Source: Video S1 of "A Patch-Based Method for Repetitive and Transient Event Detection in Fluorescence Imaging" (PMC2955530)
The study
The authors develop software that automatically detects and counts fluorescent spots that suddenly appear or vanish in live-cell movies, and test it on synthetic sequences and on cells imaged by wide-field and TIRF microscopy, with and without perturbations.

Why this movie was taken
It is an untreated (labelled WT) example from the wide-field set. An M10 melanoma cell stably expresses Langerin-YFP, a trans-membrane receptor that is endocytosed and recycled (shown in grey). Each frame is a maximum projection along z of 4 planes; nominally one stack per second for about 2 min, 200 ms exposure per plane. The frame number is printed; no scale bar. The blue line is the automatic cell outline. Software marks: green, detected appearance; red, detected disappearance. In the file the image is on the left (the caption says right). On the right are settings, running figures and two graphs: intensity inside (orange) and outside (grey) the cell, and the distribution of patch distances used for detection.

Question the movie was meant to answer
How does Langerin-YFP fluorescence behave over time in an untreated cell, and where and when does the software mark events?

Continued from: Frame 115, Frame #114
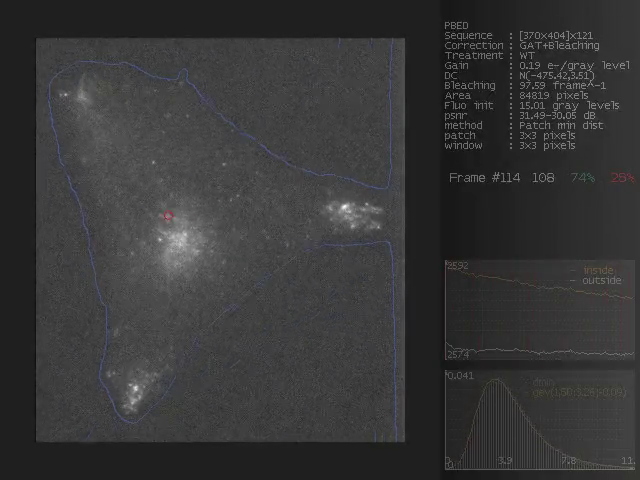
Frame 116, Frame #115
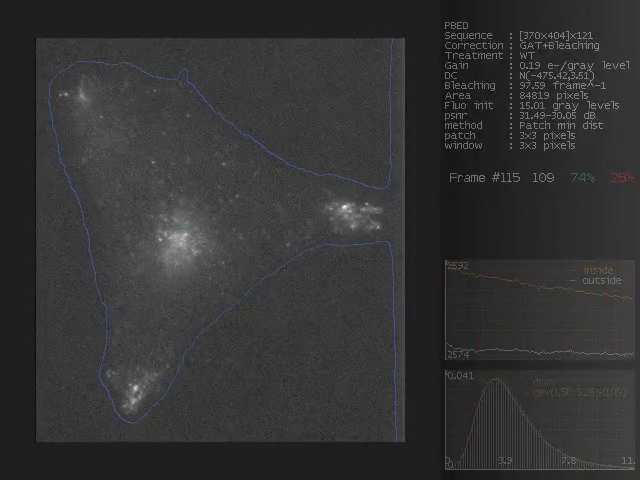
Langerin traffic barely changes over this second, and the one new event lies inside the presumed recycling compartment. The count rises to 109, which the percentages make about 81 appearances against 28 disappearances. A faint, smeared trace of the appearance mark lies across the core's side facing the far arm, but no distinct new punctum or incoming carrier stands out there. A tubule or endosome shifting within the dense store is therefore the simplest guess.

At the loss marked a second ago on the compartment's fringe, small puncta are still visible at or beside the site. This weakens complete discharge by fusion and favours a slight move or change in depth, though neighbours could be filling the view.

The crisper puncta and strands across the cell are compression refreshing, not new vesicles. The flank punctum, the one between the centre and the far arm, and the one on the compartment's margin all hold their places, consistent with tethering.

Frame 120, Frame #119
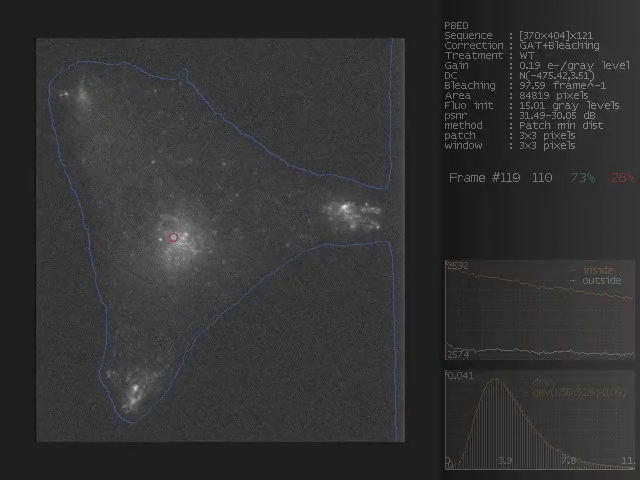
Langerin traffic stays nearly silent for three seconds, then one loss is marked within the presumed recycling compartment at frame 119, making about 81 appearances and 29 disappearances. The mark lies between the tethered punctum on the compartment's margin and the brighter core, on a punctum that is still bright. Marks here run about a frame early and this is the last frame, so the loss itself is not seen and its cause cannot be judged.

The flank punctum has lasted about 62 seconds and the one between the centre and the far arm about 22, so both fit tethered endosomes.

Over two minutes this untreated cell kept its central store and exchanged carriers with its arms in both directions. The arms did not fare alike: relative to the centre, the clustered Langerin of the far arm has fallen by about half and that of the third arm by about a third, while the field-edge arm has kept its share. Bleaching should affect all stores equally, so receptor may have been redistributed, although drift in focus could contribute. The nearly three-to-one excess of appearances does not show net receptor gain, because single moving carriers were counted repeatedly.

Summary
Langerin-YFP cycles between the cell surface and endosomes. In this cell most of the resolved signal sits in a central, presumably Rab11A-positive recycling compartment and in endosome clusters at three arm tips. From frames 0 to 119 (about two minutes), single carriers moved between these stores in both directions. A carrier ran into the field-edge arm at frames 9 to 12. One left the far arm at frame 18, paused, ran inward, turned sideways at frame 32, turned again, and reached the central compartment at frame 43; another arrived there at frame 39. One left the compartment at about frame 47 and had returned by frame 60. Another left at frame 61 and reached the far arm by about frame 77, and one left at frames 99 to 103. A bright spot inside the central store lasted from frame 13 to about 100. A punctum near a flank appeared at frame 57 and held to the end, probably tethered. Marked events were most frequent between about frames 14 and 44. The far arm lost about half its clustered signal relative to the centre.

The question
The movie answers this partly. Mean fluorescence inside the cell falls smoothly while the outside trace stays nearly flat. Above background, the loss is roughly 30%, most simply bleaching, with no sudden change. The software marks 110 events, about 81 appearances and 29 disappearances, each drawn about one frame before the change it reports. They lie around the central compartment, in the restless group toward the nearest edge (frames 3 to 13), at arm-tip clusters (frames 11 to 27, 63, 81) and above all along moving carriers (frames 17 to 43, 47 to 62, 70 to 74, 99 to 100). Location and timing are therefore clear. Their meaning is less so: many record one carrier counted again at each step, and no spreading halo identified fusion. Since luminal YFP can brighten on fusion (PMC3618057, PMC5525284), some brief appearances could be fusions, which this movie cannot separate from focus changes.

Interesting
First, one carrier took about 25 seconds from the far arm to the centre, with pauses and nearly right-angled turns, and another reversed. They may switch between crossing microtubules or between dynein and kinesin. I am confident of the paths and unsure of the cause. In the nocodazole-treated cell of the same study no bright central store is visible and puncta line the periphery, which fits a need for microtubules, though it is one cell. Imaging Langerin with labelled microtubules at higher speed, then inhibiting dynein or kinesin, would test this.

Second, the flank punctum stayed put for about a minute while other carriers moved. It may be tethered to actin, to the cortex or to another organelle. I am confident it persisted, but not about the tether. TIRF would show whether it lies at the membrane, and actin or microtubule disruption whether it is released.

Third, the arms changed unequally. The field-edge cluster kept its signal and shifted toward the cell body by about a fifth of its length, while the far and third arms dimmed relative to the centre. Receptor may be redistributing between stores. I am fairly sure of the shift and of the unequal dimming; uniform bleaching does not explain it, but focus drift could. Photoactivating Langerin in one arm and following it in three dimensions would test for exchange.

